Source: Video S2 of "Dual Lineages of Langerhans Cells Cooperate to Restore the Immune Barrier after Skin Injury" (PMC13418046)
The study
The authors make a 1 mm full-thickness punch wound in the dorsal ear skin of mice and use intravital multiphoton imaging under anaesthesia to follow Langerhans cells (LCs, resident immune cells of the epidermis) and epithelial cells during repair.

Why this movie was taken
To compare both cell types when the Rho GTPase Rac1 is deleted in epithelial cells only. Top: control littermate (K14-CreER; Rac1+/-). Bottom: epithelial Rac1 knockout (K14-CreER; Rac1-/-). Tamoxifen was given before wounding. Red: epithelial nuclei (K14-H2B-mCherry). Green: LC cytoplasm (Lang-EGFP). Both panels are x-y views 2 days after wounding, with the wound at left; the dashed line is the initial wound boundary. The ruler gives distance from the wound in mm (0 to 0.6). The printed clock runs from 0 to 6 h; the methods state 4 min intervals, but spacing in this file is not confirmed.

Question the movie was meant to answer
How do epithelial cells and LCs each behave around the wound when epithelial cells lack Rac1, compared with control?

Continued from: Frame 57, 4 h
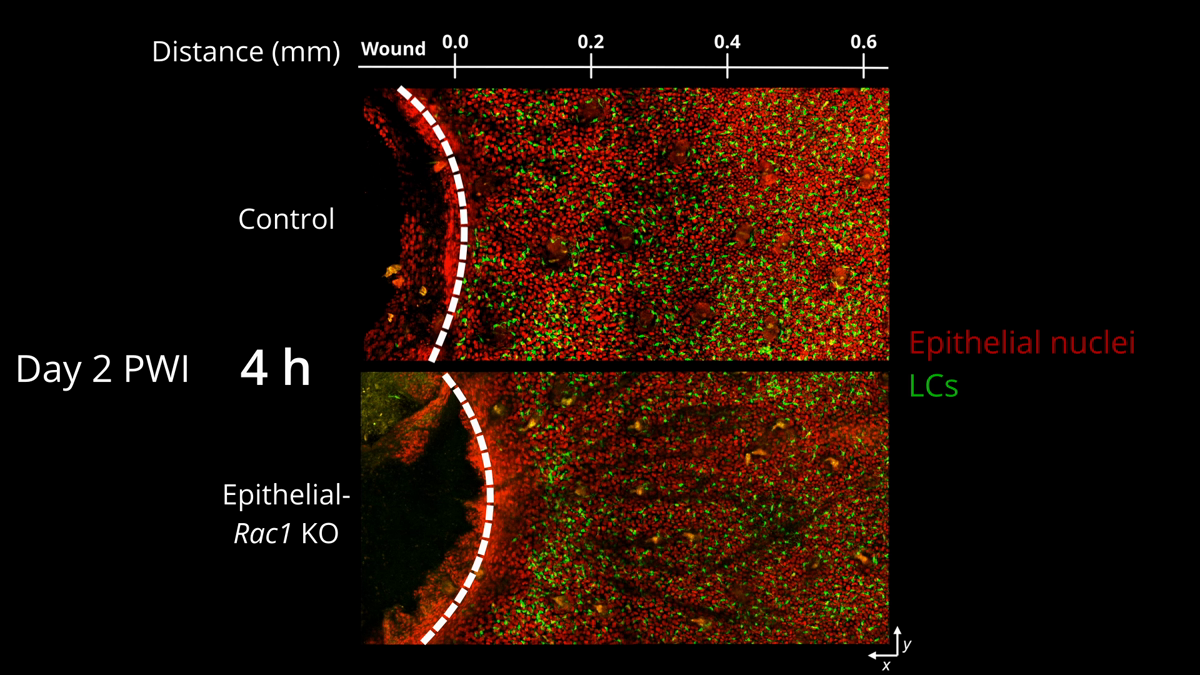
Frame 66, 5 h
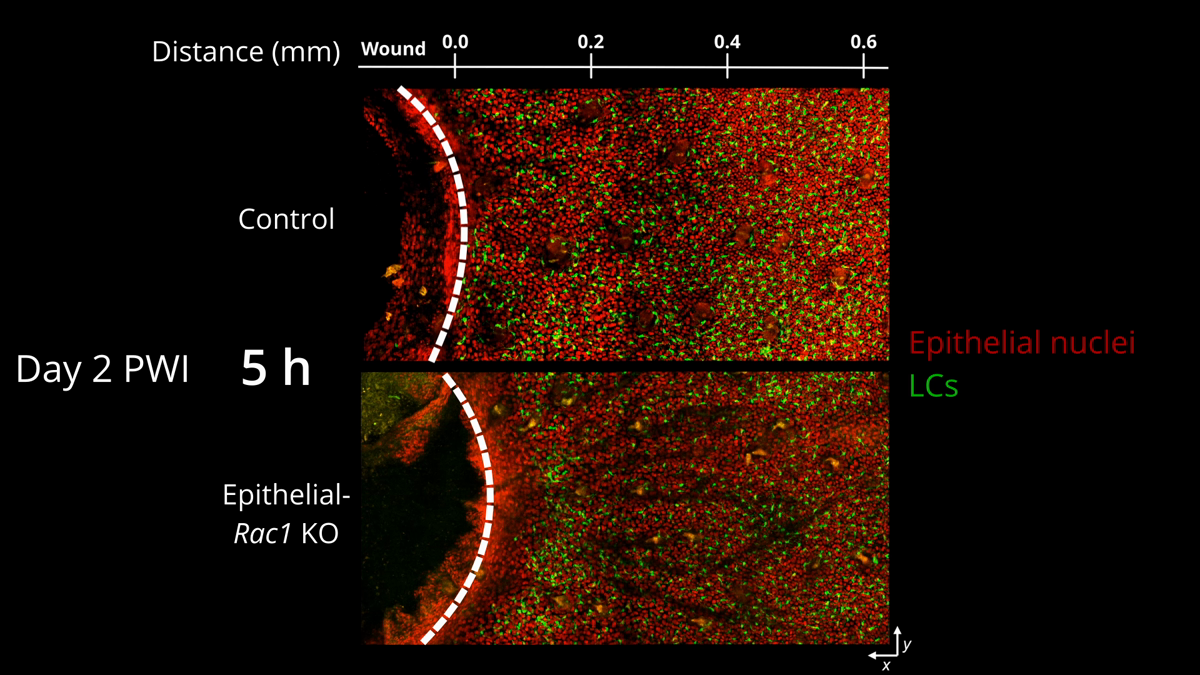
The control sheet keeps its slow advance, by just under 1 µm this hour behind the edge, while the Rac1-deficient sheet covers less than half of that and its margin stays almost fixed. Across its middle, the control tongue holds its length. Toward one end of the visible wound arc, by contrast, its edge is still moving in by 1–2 µm, and an autofluorescent fragment lying on it has travelled in the same direction, so real advance is continuing there. Resurfacing is therefore uneven along the wound rather than finished. Toward both ends of the arc, nuclei run to the edge of the imaged field, so leading cells there could advance unseen.

The knockout margin leaves its gap open, and the compact flap projecting into it keeps its shape and attachment. It could be a poorly spread epithelial projection or tissue folded or adhering at the rim, but it is not behaving as an actively extending tongue. The Langerhans cells behind the margin remain crowded and shuffle locally with little net travel, although they have Rac1 themselves. In the control, the mobile Langerhans cell near the distant follicle spreads between its neighbours into a bright, branched group about 30 µm across, which shows that such cells can contact one another closely without merging into a wound-directed stream.

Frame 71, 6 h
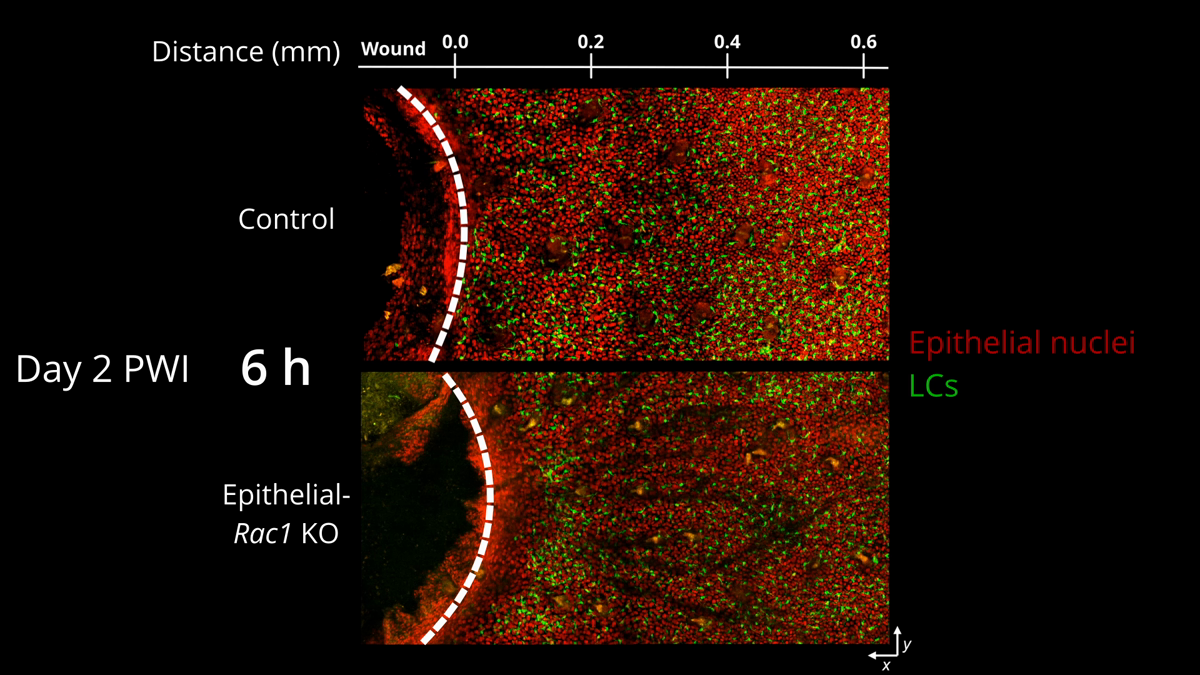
The clock turns to 6 h with the slow flow continuing in both sheets, by only a fraction of a micrometre in an interval of probably less than half an hour. Small steps have added up, however. Since 0 h, control keratinocytes 0.05–0.1 mm behind the edge have moved in by about 7 µm and their Langerhans cells by about 5 µm. Rac1-deficient keratinocytes there have moved about 4 µm, but under 1 µm at the margin, and their Langerhans cells show little net advance. The control tongue ends only slightly farther in than it began across its middle, but it is fuller, while the knockout gap is still open. In the control, the bright Langerhans cell group near the distant follicle now stretches toward another neighbour.

The knockout's Langerhans cells offer one more clue: behind the crowd, from roughly 0.2 to 0.4 mm, they look sparser. Cells moving from that zone toward the wound and stopping behind the dense band would fit, and the keratinocytes there are indeed converging on the margin, although local proliferation or recruitment, or uneven imaging depth, could contribute. Overall, losing epithelial Rac1 goes with poorer resurfacing, slower flow near the wound and a more crowded Langerhans cell zone, but the crowding itself formed before imaging began.

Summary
Keratinocytes resurface a skin wound by crawling and spreading as a connected sheet, which Rac1 normally supports through branched actin. Langerhans cells live within that sheet, so their positions depend on their own motility and on the epithelium around them. At 0 h, two days after wounding, control keratinocytes already lay beyond the original edge, and Langerhans cells were loosely spaced behind it and denser beyond about 0.4 mm. The Rac1-deficient epidermis had a dense, ragged margin beside an open gap, with Langerhans cells crowded behind it. From 0 to 6 h, follicles held position while both sheets crept past them. Control keratinocytes 0.05–0.1 mm behind the edge moved in by about 7 µm and their Langerhans cells by about 5 µm. Knockout keratinocytes there moved about 4 µm, but under 1 µm at the margin, and their Langerhans cells shuffled locally with little net advance. The control tongue filled with nuclei mainly between 0 and 3 h, and its middle advanced about 12 µm, mostly in the first 2 h. The knockout gap stayed open, though parts of the crowd look slightly less compact late on.

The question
The movie answers largely. With Rac1, keratinocytes and Langerhans cells drift toward the wound together, faster nearer the edge, at about 1 µm per hour. Without epithelial Rac1, the sheet still flows but slows toward a nearly fixed margin, and Langerhans cells, although they retain Rac1, crowd behind it. The 0 h frames show the crowding, comparing 0 with 6 h shows the flow, and 3 h onward best shows the fuller tongue. This fits epithelial Rac1 helping the sheet advance and influencing Langerhans cell distribution. The displacements seen are too small to have built the crowd, which must predate imaging. One wound per genotype, viewed in x-y, cannot establish mechanism or exclude deeper epithelium.

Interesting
First, knockout Langerhans cells crowd roughly 0.06–0.11 mm behind the drawn boundary, which itself bows to about 0.05 mm on the ruler, where faster-moving keratinocytes converge on the slow margin. They may be carried there and held, or they may have divided or been recruited there. The pattern is clear; the cause is uncertain. Photoconversion from day 0 and EdU labelling could separate these.

Second, knockout epidermis has roughly radial, nucleus-poor streaks, present from 0 h and at most slightly clearer by 6 h. They might be folds or thinned tissue under uneven tension. Confidence is low, because imaging depth could contribute; z-stacks and laser cuts measuring recoil would test this.

Third, nuclei are more widely spaced near the wound in both genotypes, so spacing alone does not explain the crowding. The control flow, faster toward the wound, does suggest stretching that could spread Langerhans cells. Almost none are visible in this tongue, yet another wild-type day-2 wound from the study has many, so depth or timing may matter. I am moderately sure of the flow, less of the stretching's effect. Three-dimensional membrane segmentation and imaging through later days could test both.

